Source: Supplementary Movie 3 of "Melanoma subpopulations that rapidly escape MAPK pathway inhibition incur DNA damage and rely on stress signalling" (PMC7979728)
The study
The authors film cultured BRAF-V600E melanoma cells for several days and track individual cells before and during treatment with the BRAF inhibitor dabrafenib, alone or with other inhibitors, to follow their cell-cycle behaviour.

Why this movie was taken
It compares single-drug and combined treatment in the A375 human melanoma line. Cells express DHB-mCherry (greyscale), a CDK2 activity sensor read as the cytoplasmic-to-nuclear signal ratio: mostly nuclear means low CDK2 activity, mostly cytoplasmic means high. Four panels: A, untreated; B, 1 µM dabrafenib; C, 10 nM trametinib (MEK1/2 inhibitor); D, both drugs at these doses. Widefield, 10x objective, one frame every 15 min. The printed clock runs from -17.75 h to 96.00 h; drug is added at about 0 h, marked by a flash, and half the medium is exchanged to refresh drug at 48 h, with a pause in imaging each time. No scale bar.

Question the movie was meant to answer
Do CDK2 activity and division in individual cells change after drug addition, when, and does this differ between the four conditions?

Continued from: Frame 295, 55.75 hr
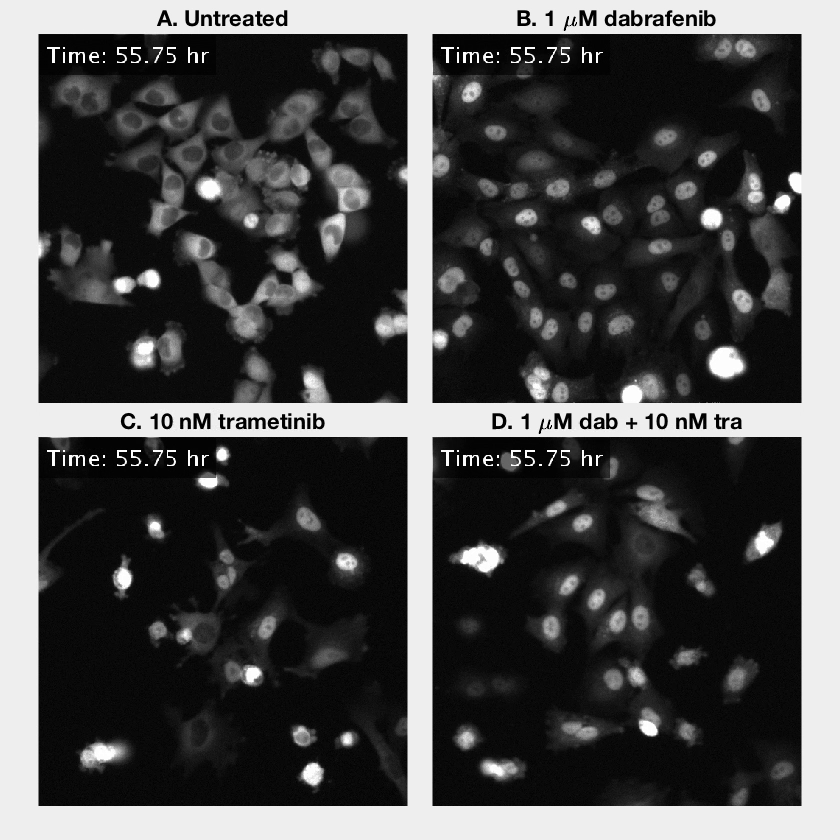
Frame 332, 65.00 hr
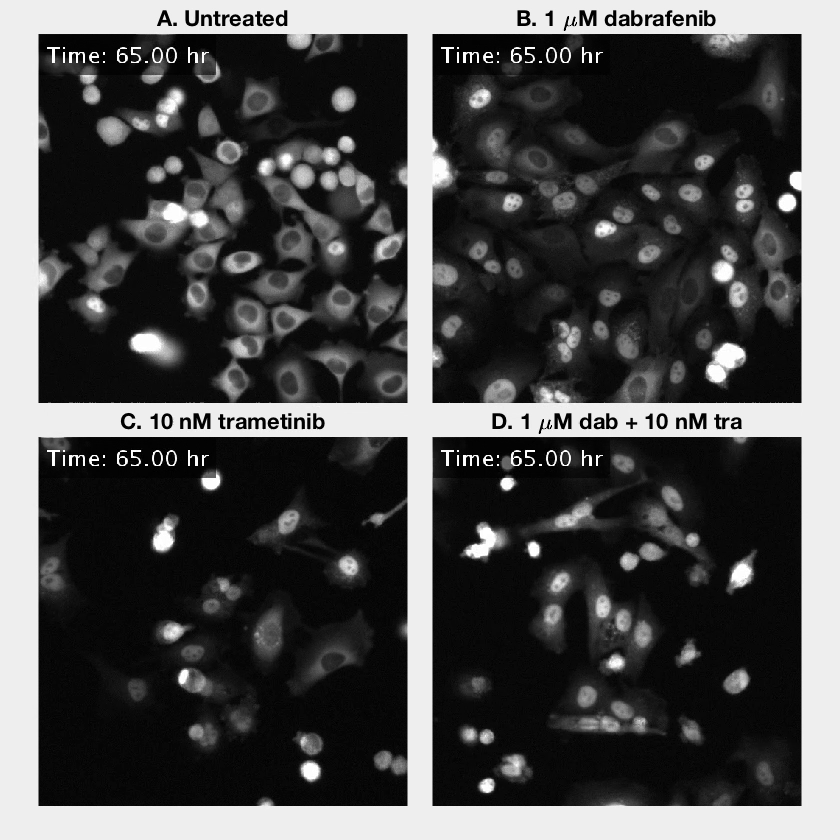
Cells under either single drug are cycling despite treatment, and under trametinib one lineage has already completed a second division. Both re-entered daughters of the 44.5 h mitosis round up: one is a sphere by 57.75 h and two cells at 58.25 h, the other a sphere by 58.25 h and two at 58.75 h. That is a cycle of about 14 h with MEK inhibited. At least one of the resulting cells holds nuclear sensor to 65 h. Nearby, a large spread cell gains a dark nucleus and another loses most of its nuclear sensor.

Under dabrafenib, the few dim cells have become roughly eight large cells with dark nuclei, scattered among neighbours that still hold sensor. CDK2 has therefore risen despite refreshed drug, probably through adaptive RAS-RAF signalling that restores some ERK activity and cyclin D.

In the combination field, the high-CDK2 exception keeps its dark nucleus to 64 h, rounds by 64.5 h and is two cells at 65 h, so even dual inhibition leaks one division.

Untreated cells enter another mitotic burst from about 62 h, roughly 17 h after the previous one began. The dabrafenib sphere, round since 52 h, breaks into bright lobes by 64.75 h, suggesting death or abnormal division.

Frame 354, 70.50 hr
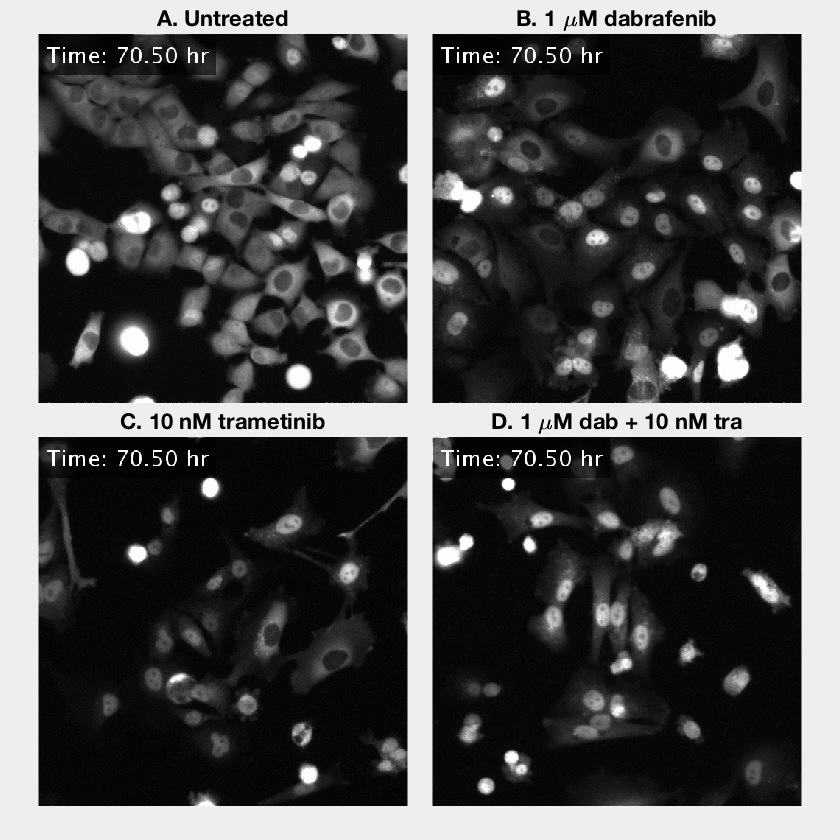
Escape from arrest is advancing in individual cells under either single drug, while spread combination cells keep CDK2 low. The large trametinib cell that had lost most of its nuclear sensor now has a clearly dark nucleus, and its spread neighbour keeps one. At least one cell born in the second trametinib division near 58 h still holds nuclear sensor about 12 h later, so one lineage has stopped while others start.

Under dabrafenib, the large cell at the upper edge goes from strong nuclear sensor at 63.5 h, through an even signal at 65.5 h, to a dark nucleus by 70.5 h. A change over about 7 h fits cyclin E and A accumulating once Rb is inactivated. Most neighbours still hold nuclear sensor, so escape is probably set by each cell's residual ERK activity and its cyclin D to p27 balance. I see no clear dabrafenib escapee division yet, though one high-CDK2 cell contracts into a bright body at 70.5 h.

In the combination field, the two daughters of the 65 h division cannot be followed securely in the crowded cluster.

Untreated cells keep rounding and splitting. Earlier-dividing daughters flatten into a sheet, some already with darker nuclei, consistent with rapid re-entry. Bright or vacuolated bodies persist in the drug fields, suggesting continued death in a minority.

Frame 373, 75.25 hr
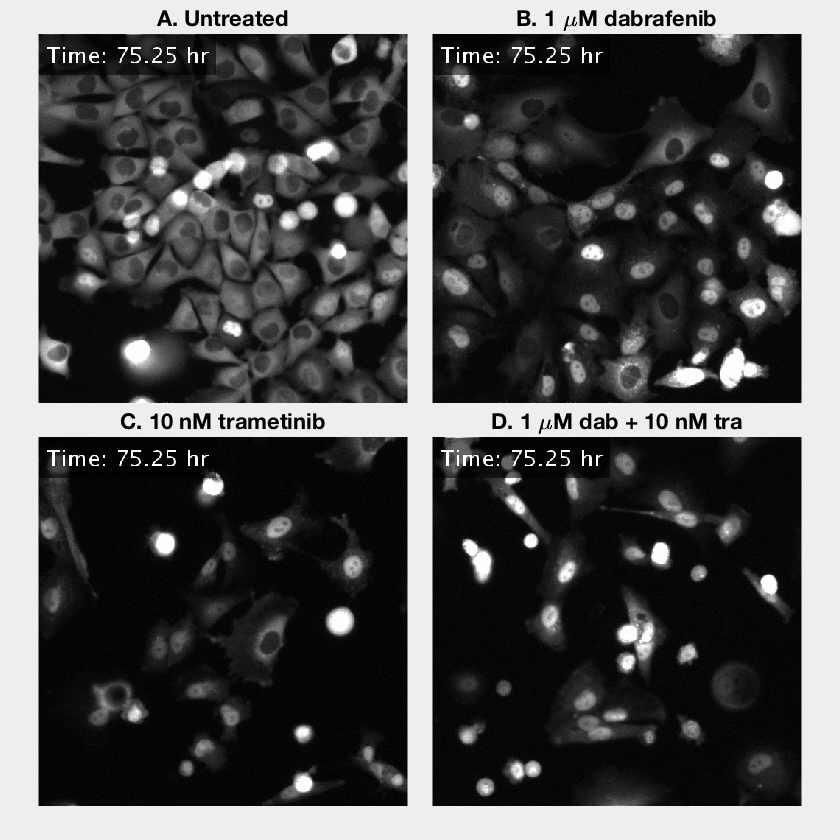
Escape is now carrying single-drug cells into mitosis. Under dabrafenib, a high-CDK2 cell at the upper left keeps its dark nucleus until about 73.5 h, contracts into a bright uniform body by 74 h and is two cells at 74.5 h. Another at the right edge rounds by 73.75 h and splits by about 74.25 h. CDK2 activity regained under BRAF inhibition therefore leads to real divisions. Other escapees keep dark nuclei among arrested neighbours.

Under trametinib, one of the two large high-CDK2 cells stays spread with a dark nucleus until at least 74.5 h, then rounds into a bright, uniform sphere by 75.25 h. Rounding within 45 min suggests cyclin B-CDK1 has switched on, although division is not yet shown. Its neighbour remains flat with a dark nucleus.

The combination's spread cells still hold sensor in their nuclei. One compact cell there swells into a large, faint balloon from about 72.5 h, suggesting membrane failure and sensor dilution or leakage, as in necrosis-like death.

Untreated cells keep dividing; newborn pairs briefly show nuclear sensor, while many neighbours in the packed sheet have already re-exported it.

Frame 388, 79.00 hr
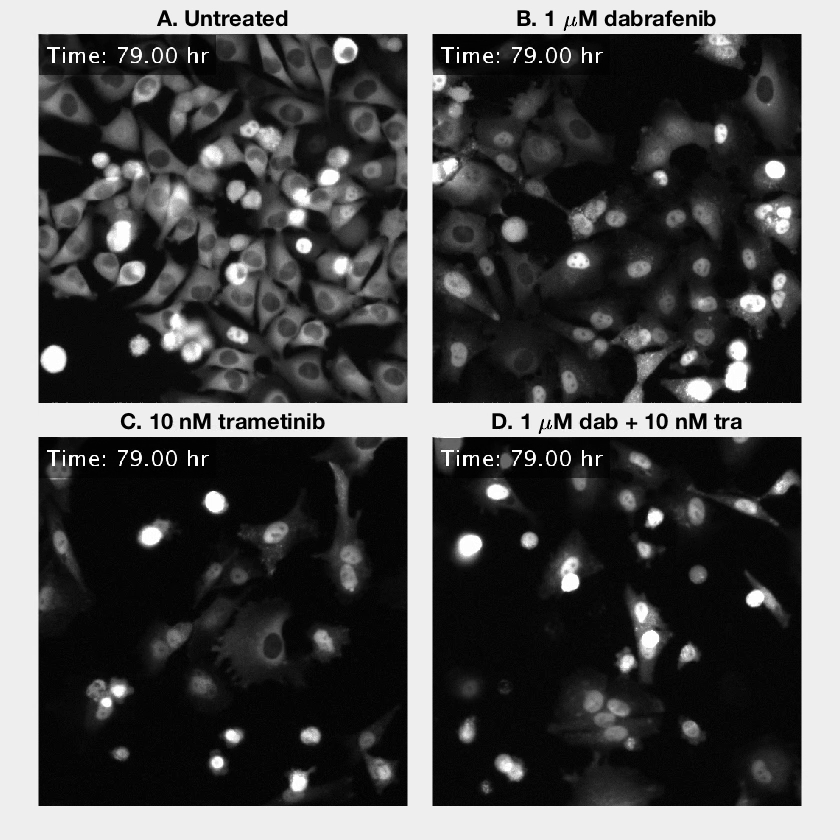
Escapees under either single drug are now passing through mitosis, and under dabrafenib several do so within about 2 h. One rounds at 76.5 h and is two bodies by 77 h; the large spread cell near the upper edge rounds at 77.5 h and pinches into two at 78 h; a high-CDK2 cell at the lower edge is a sphere at 77.75 h and two by 78.25 h; and one at the upper left rounds at 78.5 h and splits by 78.75 h. A fifth, on the left, is a uniform sphere at 79 h. Most new daughters spread quickly with an even signal, too young to read their CDK2 state. The clustering may reflect a shared time of escape after the 48 h drug refresh.

The rounded trametinib cell split by 75.5 h, confirming the suspected mitotic entry. Its daughters have nuclear sensor at 79 h, so CDK2 is low, though under 4 h is too soon to call arrest. Its neighbour stays spread with a dark nucleus.

The combination's spread cells remain low-CDK2, consistent with tighter ERK suppression. Its balloon fades and vanishes by 77.75 h, supporting membrane rupture. A swollen trametinib cell also breaks into bright bodies, probably dying.

Untreated cells keep dividing: spheres in the sheet become pairs within 0.75 h.

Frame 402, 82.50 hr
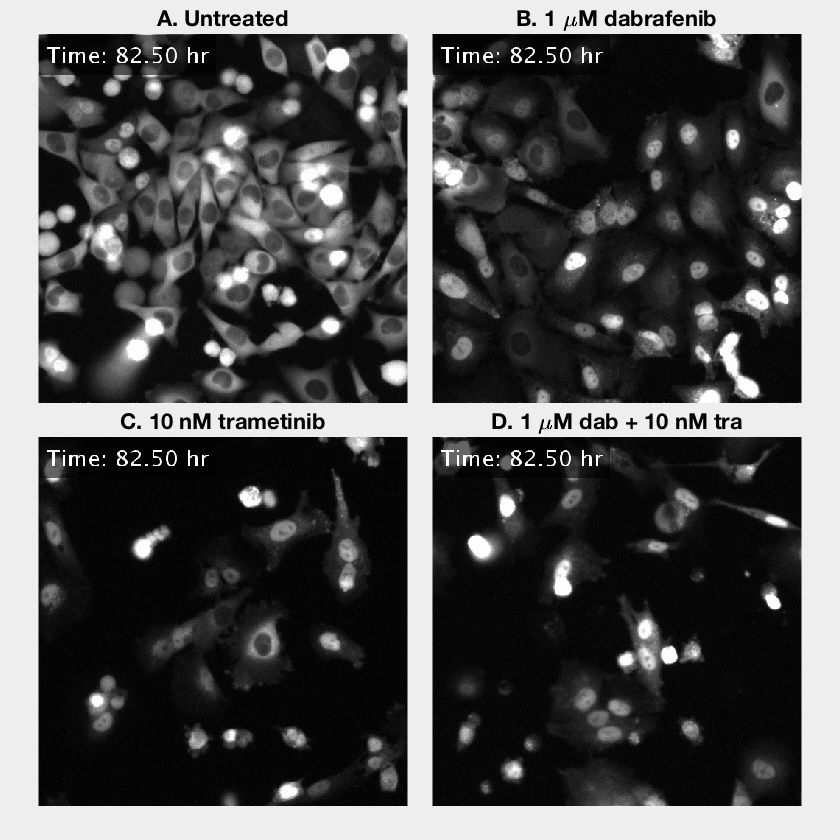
Dabrafenib escapees keep dividing, and one escapee's daughter is already re-entering the cycle. The left sphere splits into two at 79.75 h, and its daughters overlap as they spread. The daughters of the 78 h division refill their nuclei with sensor by about 80 h, so their CDK2 is low. By contrast, one daughter of the 74.5 h division goes from a nuclear-to-cytoplasmic ratio of about 1.6 at 76.5 h to 0.7 at 82.5 h. Its CDK2 has risen within about 8 h of mitosis, much as in untreated cells, so escape need not end after one round. Another escapee at the left rounds up at 82.5 h.

Under trametinib, the remaining large high-CDK2 cell contracts and brightens with its nucleus still dark, possibly nearing mitosis, and a smaller neighbour gains a dark nucleus from about 80 h. Rounded cells there break into blebbed clusters, suggesting apoptosis.

Untreated cells, with ERK still driving cyclin D, enter a third mitotic burst: round cells roughly double from 79 to 80.5 h, about 17 h after the burst near 62 h. Round cells had not cleared between these bursts, so inherited synchrony is blurring.

The combination's spread cells still hold sensor in their nuclei. One hollow-looking, swollen cell may be dying.

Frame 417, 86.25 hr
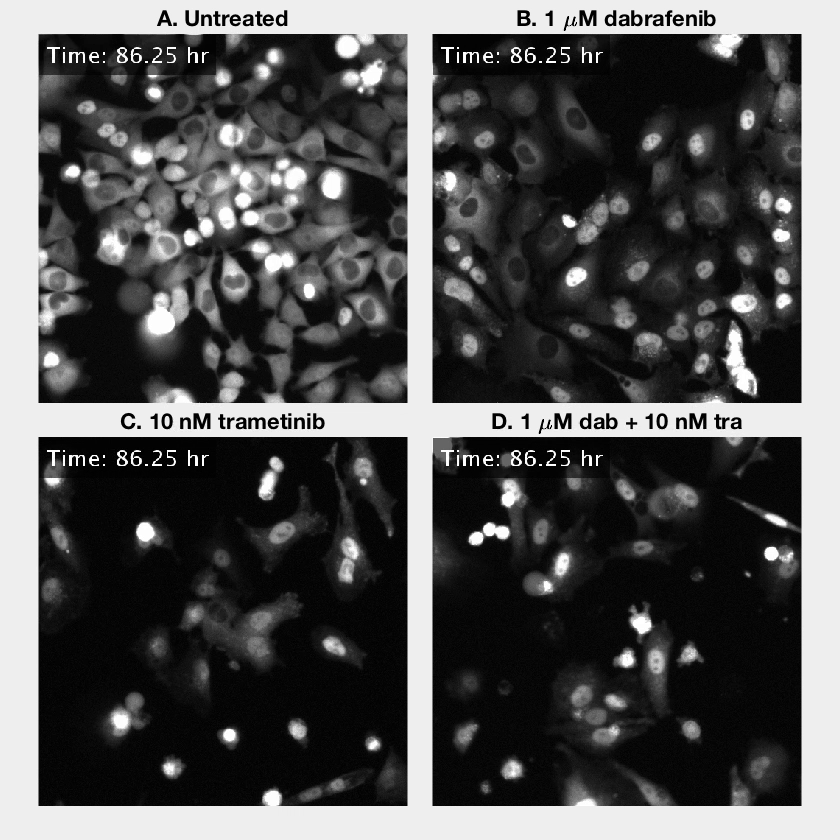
Even with the MEK inhibitor present, the second large trametinib escapee completes mitosis, confirming that its high CDK2 activity led to division. It stays spread with a dark nucleus until 83.25 h, is a smooth sphere by 83.75 h and two touching spheres by 84.25 h. By 86.25 h the flattened daughters hold modest nuclear sensor, so CDK2 has dropped as cyclins are destroyed at mitotic exit; only about 2 h old, they cannot yet be called arrested. The smaller neighbour keeps its dark nucleus beside them.

Under dabrafenib, the high-CDK2 cell at the upper right rounds at 83.5 h and splits by 84 h, about 13 h after its nucleus had clearly darkened, a plausible length for S phase and G2. The escapee that rounded at the left splits by 83.5 h. The re-entered daughter of the 74.5 h division keeps a dark nucleus, while both daughters of the 78 h division hold bright nuclear sensor, so fates differ between families.

The combination's spread cells still keep sensor nuclear. One bright sphere resolves into three bodies, perhaps an abnormal division, fragmentation or separating cells. A faint balloon swells beside another cell, suggesting further membrane failure.

The untreated burst continues, with many spheres splitting and newborn cells briefly showing nuclear sensor.

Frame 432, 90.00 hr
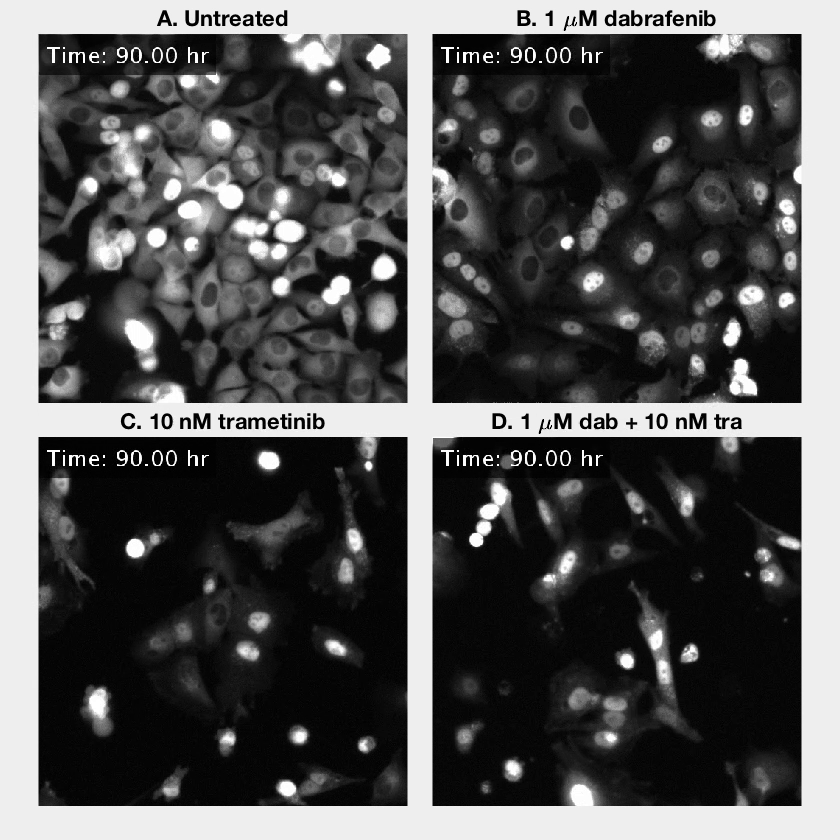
Escape from arrest still proceeds in repeated bouts under either single drug. In the dabrafenib field, the large high-CDK2 cell near the lower edge keeps its dark nucleus at 87.25 h, is a sphere by 87.5 h and splits at 88.25 h. It leaves two flat, dim cells with weak nuclear sensor. Others deepen their nuclear exclusion, consistent with further cyclin E and A build-up, and the re-entered daughter of the 74.5 h division remains among them.

Under trametinib, the daughters born at 84.25 h now hold bright nuclear sensor about 6 h after mitosis. CDK2 remains low, and residual ERK may be too weak for prompt recommitment. The smaller cell beside them keeps a dark nucleus, and a nearby spread cell loses its nuclear contrast, suggesting rising CDK2.

In the combination field, a compact, spiky cell re-spreads beside a low-CDK2 neighbour, so compact cells are not all dying. The three bright bodies stay round, making normal division less likely.

Untreated cells keep splitting, including one that goes from sphere to pair within 0.75 h. Small, uniform cells low in the sheet broaden, many with dark nuclei, as expected when ERK supports rapid re-entry.

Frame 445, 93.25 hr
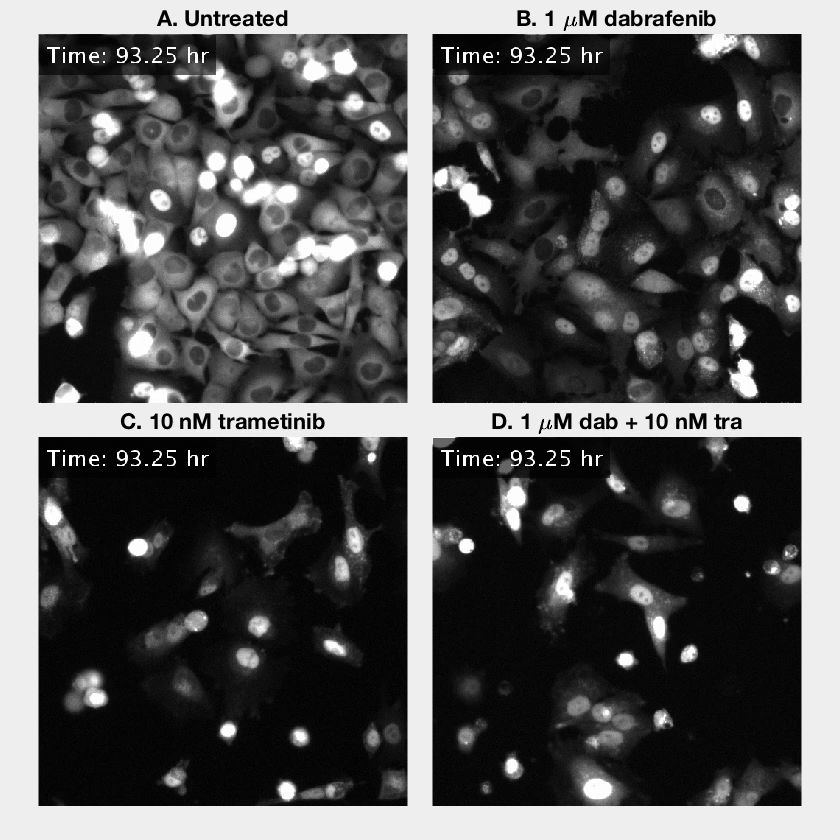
Several dabrafenib escapees reach mitosis close together, so renewed CDK2 activity under BRAF inhibition is leading to divisions, not just attempts. At the upper left, a dark-nucleus cell rounds at 92 h and is two cells by 92.5 h. It is the re-entered daughter of the 74.5 h division, so this lineage has completed a whole cycle of about 18 h in the drug. Its large neighbour goes from spread at 92.25 h to a bright doublet at 92.75 h, a cell below them rounds by 92 h and splits at 92.25 h, and one at the left edge becomes two touching bodies by 93.25 h. Thin, ragged, even-signal cells then mark rapid post-mitotic spreading. The daughters of the 78 h division instead still held bright nuclear sensor at about 92 h, 14 h after mitosis, so some families pause while others cycle.

Under trametinib, the daughters born at 84.25 h still hold nuclear sensor about 9 h later, beyond the 5 to 8 h many untreated daughters needed, which favours a G1 pause. The dark-nucleus cell beside them contracts and is a bright sphere by 93.25 h, so it is probably entering mitosis.

Combination cells migrate and retract tails while staying low-CDK2.

Two neighbouring untreated spheres split into four by 91 h, then spread by about 92 h.

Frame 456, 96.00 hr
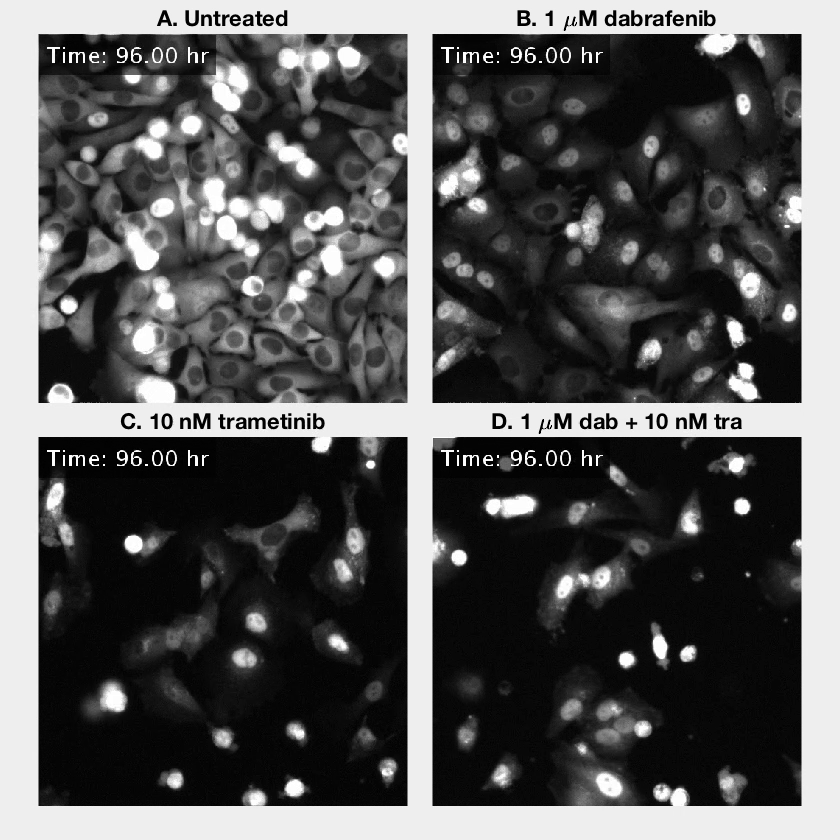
Four days in, either single drug still leaks new cycling while the combination holds its spread cells at low CDK2. Under trametinib, a spread cell near the top goes from nearly even sensor at 93.25 h to a clearly dark nucleus by 96 h. This fresh CDK2 rise shows the earlier escapees were not the last. The rounded cell beside the 84.25 h daughters elongates by about 94 h, but I cannot separate its products from its neighbours. Those daughters, and the pair born at 75.5 h, still hold nuclear sensor, nearly 12 h and 20 h after mitosis, strengthening the case for a lasting pause in these families.

Under dabrafenib, two more high-CDK2 cells round at about 93.5 h and split by 94 h. One is probably a daughter of the 79.75 h division, which would be a second full cycle under drug. Spread cells with nuclear sensor now occupy the area of ragged cells, so those were probably newborn daughters with low CDK2. Other large cells keep dark nuclei, so escape remains mixed.

Combination cells keep nuclear sensor as they move and contract. Two bright spheres appear near the lower edge, but I cannot tell whether they divided or drifted in.

An untreated sphere splits within 0.5 h between 93.75 and 94.25 h, and dark nuclei still dominate the lower sheet, consistent with continued ERK-driven re-entry.

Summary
In A375 melanoma cells, BRAF-V600E drives MEK, ERK and, from other work, cyclin D, Rb inactivation and CDK2; DHB-mCherry leaves the nucleus as CDK2 rises. Before drug, cells divided and many re-exported the sensor within 10 h. Untreated cells kept doing so, forming a crowded sheet with mitotic bursts from about 44.75, 62 and, less sharply, 79 h. After drug addition, committed cells still divided, but by 14.5 h many daughters held low CDK2, probably because cyclin D fell. The combination was almost uniformly low by 28.75 h, whereas about ten dabrafenib cells were high, some after a fresh rise, until a wave of divisions largely ended by 43 h. Arrest then leaked. Under trametinib, both daughters of a 44.5 h division re-entered within about 8 h and divided again near 58 to 59 h. Under dabrafenib, nuclei darkened from about 55 to 70 h, and repeated divisions followed from 74 to 94 h. Adaptive or residual ERK signalling is a likely cause, but ERK was not imaged. Bright, fragmented or ballooning cells suggest some death under all drugs.

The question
Yes: CDK2 activity and division fell in every drug condition, with a delay, because committed cells first finished their cycles (0.25 to 14.5 h). The combination was lowest by 28.75 h; dabrafenib followed by 43 h, and trametinib kept a few high-CDK2 cells throughout. Escape under single drugs is clear from 58 h (trametinib) and 74 h (dabrafenib); the trametinib division at 83.25 to 84.25 h and the dabrafenib ones at 74.5, 78 and 84 h are well-followed examples. Combination cells stayed mostly low, but one had a dark nucleus near 46 h and another kept one from about 55 h and divided at 65 h. The movie answers when and whether clearly, but the ranking only partly: it shows one field per condition, with unequal starting cell numbers, migration, losses and few quantified tracks.

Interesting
Families of escapees behave differently. One dabrafenib daughter born at 74.5 h raised CDK2 within about 8 h and divided at 92.5 h, and the trametinib lineage above cycled in about 14 h, whereas daughters born at 78 h (dabrafenib) and 75.5 and 84.25 h (trametinib) kept nuclear sensor for about 12 to 20 h. Some mothers may pass on ERK activity or cyclin D, others DNA damage that raises p21. Confidence is good for the split and low for the cause; track lineages with ERK and p21 reporters, then stain for γH2AX.

Multinucleate cells appear under single drugs, and one untreated cell stayed round for about 22 h before re-spreading with several bright bodies. Mitotic errors may therefore pre-exist, and drug could add to them. I am fairly sure about the abnormal cells but unsure of a drug effect; film histone and tubulin markers and count errors per mitosis.

Several dabrafenib cells carry bright cytoplasmic specks at 79 h and 96 h. These could be lysosomes or autophagosomes that retain stable mCherry, or sensor aggregates. Confidence is low at this magnification; image with LAMP1 or LC3 at high resolution, with and without bafilomycin.

